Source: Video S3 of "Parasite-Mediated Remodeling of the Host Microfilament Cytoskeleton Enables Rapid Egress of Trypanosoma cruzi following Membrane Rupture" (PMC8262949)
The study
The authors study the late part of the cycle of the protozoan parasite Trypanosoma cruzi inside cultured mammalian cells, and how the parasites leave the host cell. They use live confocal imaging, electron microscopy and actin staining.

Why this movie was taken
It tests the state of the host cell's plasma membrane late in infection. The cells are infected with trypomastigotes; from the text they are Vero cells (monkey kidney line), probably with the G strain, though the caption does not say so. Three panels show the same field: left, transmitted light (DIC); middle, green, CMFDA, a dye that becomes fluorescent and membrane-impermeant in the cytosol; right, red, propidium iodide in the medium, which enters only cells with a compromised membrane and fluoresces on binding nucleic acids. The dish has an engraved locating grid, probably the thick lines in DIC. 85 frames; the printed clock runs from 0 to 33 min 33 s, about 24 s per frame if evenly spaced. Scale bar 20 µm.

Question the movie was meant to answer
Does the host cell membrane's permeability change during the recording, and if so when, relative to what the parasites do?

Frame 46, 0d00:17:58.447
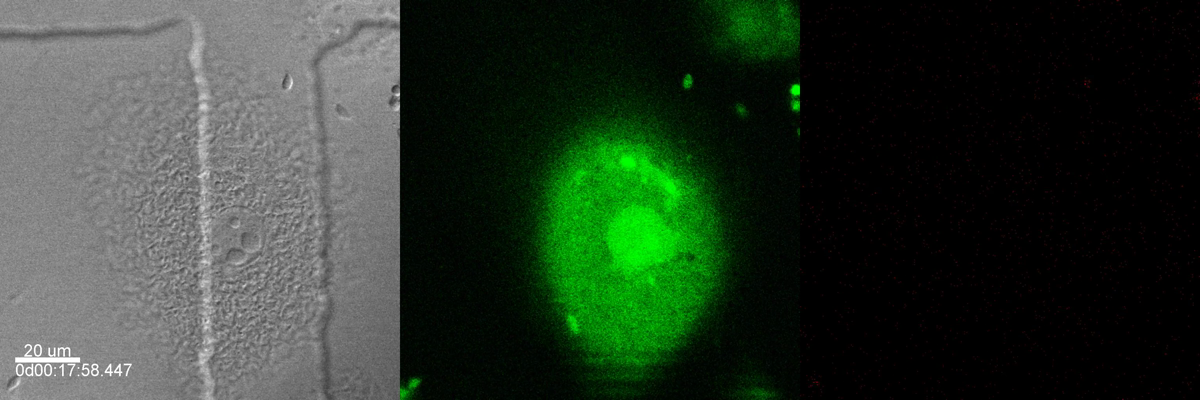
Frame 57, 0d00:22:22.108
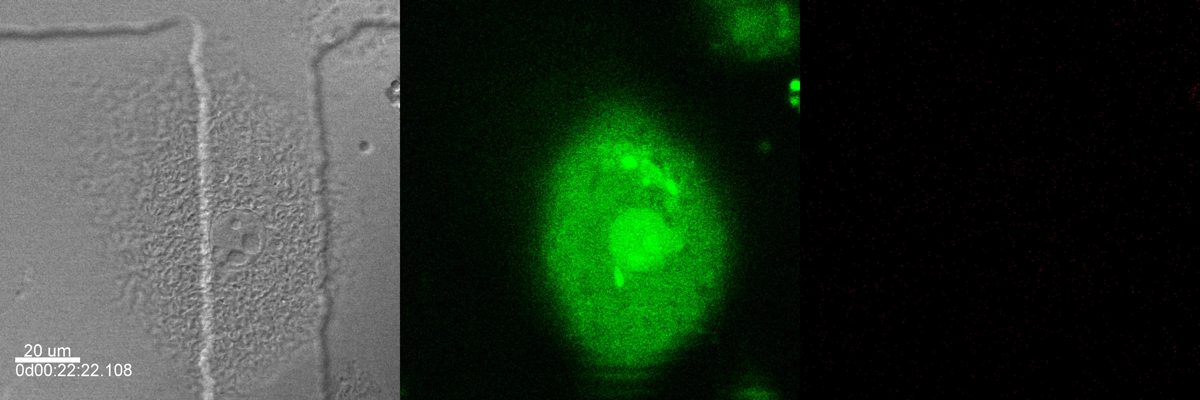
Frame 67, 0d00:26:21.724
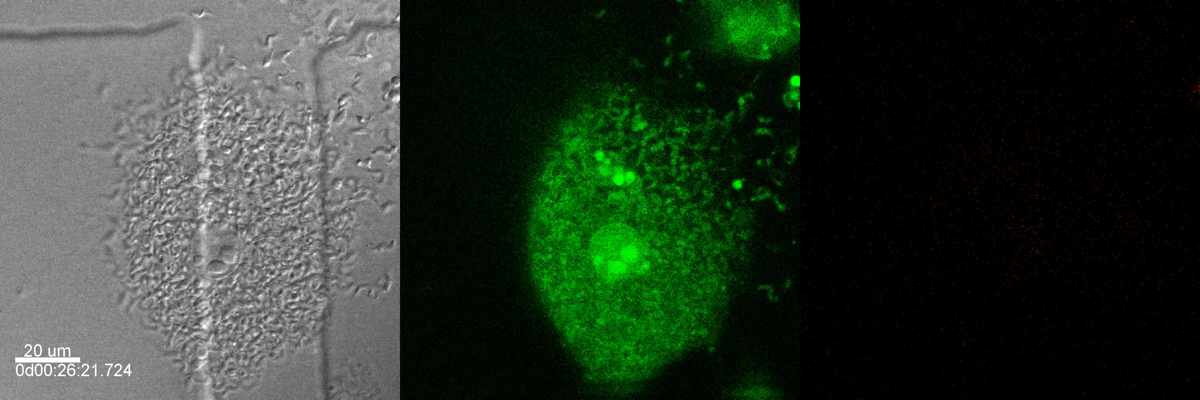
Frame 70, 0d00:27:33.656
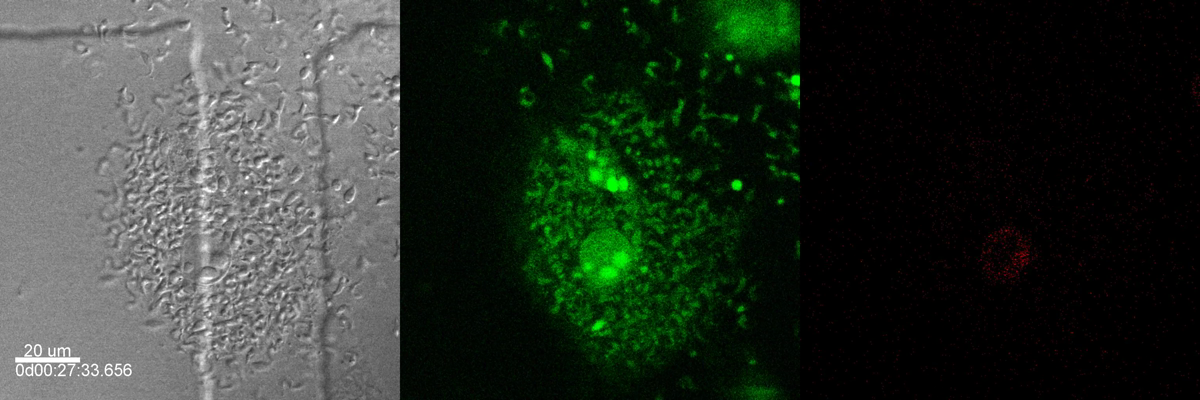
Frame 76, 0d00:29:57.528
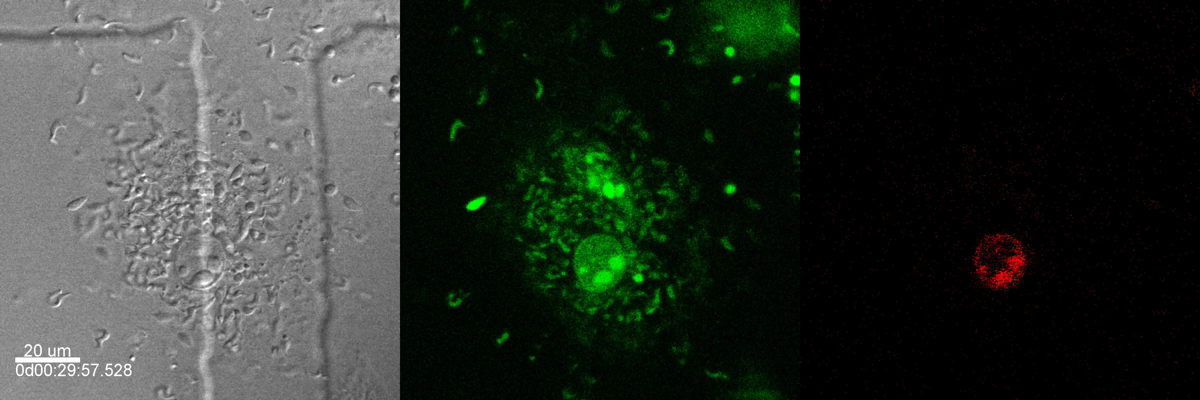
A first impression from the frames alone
A whole cluster of parasites is outside while most of the host still holds its CMFDA. Seen: at 25:34 a compact group of slender, CMFDA-positive parasites (a rough count gives about twenty or more) lies beyond one flank. The dome is still largely dye-filled, only that flank has dimmed, and the nucleus has no propidium. Known: a membrane that became generally leaky well beforehand should already have lost soluble dye across the cell and let propidium reach DNA. Inference: parasites may leave as a dense plug through a local opening, with general loss of the barrier following. The thin host margin seen at 4:24 reaches toward this place, so the opening could be at the lamella rather than the dome wall. The order of breach and first exit falls inside one 24 s gap.

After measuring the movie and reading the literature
Parasites exit one side while dye drains
In this cell, and in 2 of 4 other filmed cells, parasites were already outside on one side while the far side still held most of its dye; this fits a local tear, which the paper itself shows, and does not show that parasites left before the cell began to leak.

The observation holds. At 25:10 the space beyond the upper-right flank is empty apart from a round body; at 25:34 a compact group of slender, dye-positive parasites lies there in DIC and CMFDA. Automated counting gives 1-2 objects before, then 13, 18 and 25; the first reader's twenty is plausible but not shown.

The dimming needed care because the focal plane wanders and 25:34 is a low-focus frame. With that removed, the two exit-side sectors hold 0.80-0.81 of their expected dye, two others 0.94, four on the far side 1.01-1.03, and the core 0.96. One frame later the exit side is near one half and the far left above 0.9; by frame 69 the far left is at 0.50-0.59. Propidium over the nucleus is at baseline at 25:34 and clearly up from frame 67.

The best reading for this cell is a tear on one flank, with nearby parasites spilling out and dye draining through packed cytoplasm over one to two minutes. Exit side and dye order are seen; the hole, its position and diffusion are inferred. A bright far side is what drainage from one hole gives. It does not show that parasites left before the barrier failed: the exit flank had already lost a fifth of its dye. DIC texture had also risen 24-33% everywhere, so something cell-wide accompanied the opening; the cause is untested.

One-sided exit with the far side still dye-filled occurs in 3 of 5 movies: this one, S2 and S7. Two go the other way. In S4 texture is up and some dye is lost one frame before dispersal, with parasites still at the margin, and the far side is at 0.55 once they have dispersed. In the confluent monolayer of S8, propidium entry and dye loss begin while parasites stay packed inside. In S7 propidium is already slightly up in the first exit frame. No movie of the five shows parasites outside an undimmed flank, so 'parasites first' has no support. Deciding the order needs faster 3D imaging with a membrane marker.

The paper already shows this. Figure 3 is the same cell: its 0 s panel matches frame 66, with an arrow at the rupture site, parasites outside, dye filling most of the cell and no propidium. Figure 2A repeats it for the S2 cell. Figures 1, 4 and 6-9 were not opened. Left as new is only that exit began at least one frame before the panel called 0 s, and a measured dye gradient. Five searches and two opened papers gave no closer test.

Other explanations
(1) Breach precedes exit by seconds to tens of seconds. For: S4 frame 86, with parasites still at the margin, has DIC texture up 18-35% in 3 of 4 non-nuclear regions and CMFDA down 12% at the nucleus and 13-20% at the lower and left margin; of the dye drops, only nucleus and left clearly, and one lower region barely, exceed the pre-event range, while the other lower region does not, and the far side is at 0.99. In S8 PI rises from frame 21 and dye falls clearly from frame 22 with parasites still packed inside. In S7 PI is already 6.9 against 4.5 +/- 0.3 in the first frame with parasites outside, and was 4.7-5.3 in the three frames before. So 2 of 5 movies favour leak first and S3, S2 and S7 cannot order the two. About 60% as the usual order.
(2) Focus shift mimics the dimming. The side-specific loss survives correction. Under 5%.
(3) Cluster from the neighbour or an unseen cell. The neighbour shows no lasting fall and exit continues from this flank. About 3%.
(4) Opening at the thin lamella rather than the dome wall. The cluster lies at or beyond the dim margin of frame 12; one plane cannot decide. Cannot tell.
(5) Dome collapse, flattening or a refractive change accompanies rupture and gives the cell-wide DIC change. Likely; cause untested.

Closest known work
Nearest, opened: PMC8262949 (source). Same cell, same local rupture, CMFDA largely retained at egress, PI later. Left as new: only that exit began at least one frame before the panel called 0 s, and a measured spread of dye loss.
PMC13228002 (opened, keyword passages): T. cruzi egress by impedance, fluorescent parasites and expansion microscopy; cites the source for actin; no dye-against-exit order in the passages read.
PMC8787462 (opened, keyword passages): trans-sialidase mutants impaired in egress; no rupture timing in the passages read.
PMC5824807 (not opened, search opening only): high-speed video of 56 P. berghei gametocyte egress events, host swelling then rupture; different parasite and host.
PMC6282021 (not opened): review of host-exit pathways.

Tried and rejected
The raw whole-cell drop in frame 65 was set aside as mostly focus. The raw upper-right/lower-left ratio drifts too much (0.70-1.09 before the event; frame 65 at 0.83 lies inside that range) and was replaced by regression. A pre-exit sign in frame 64 (dye z -2.6 and -2.7 in the two exit sectors, DIC z 1.3-2.6) is in the direction of leak before exit but marginal among many regions, and not claimed. Signal between cluster parasites rises in frame 65 (20th percentile 7.8 to 11.5); blur from parasites or leaked dye would both give it.

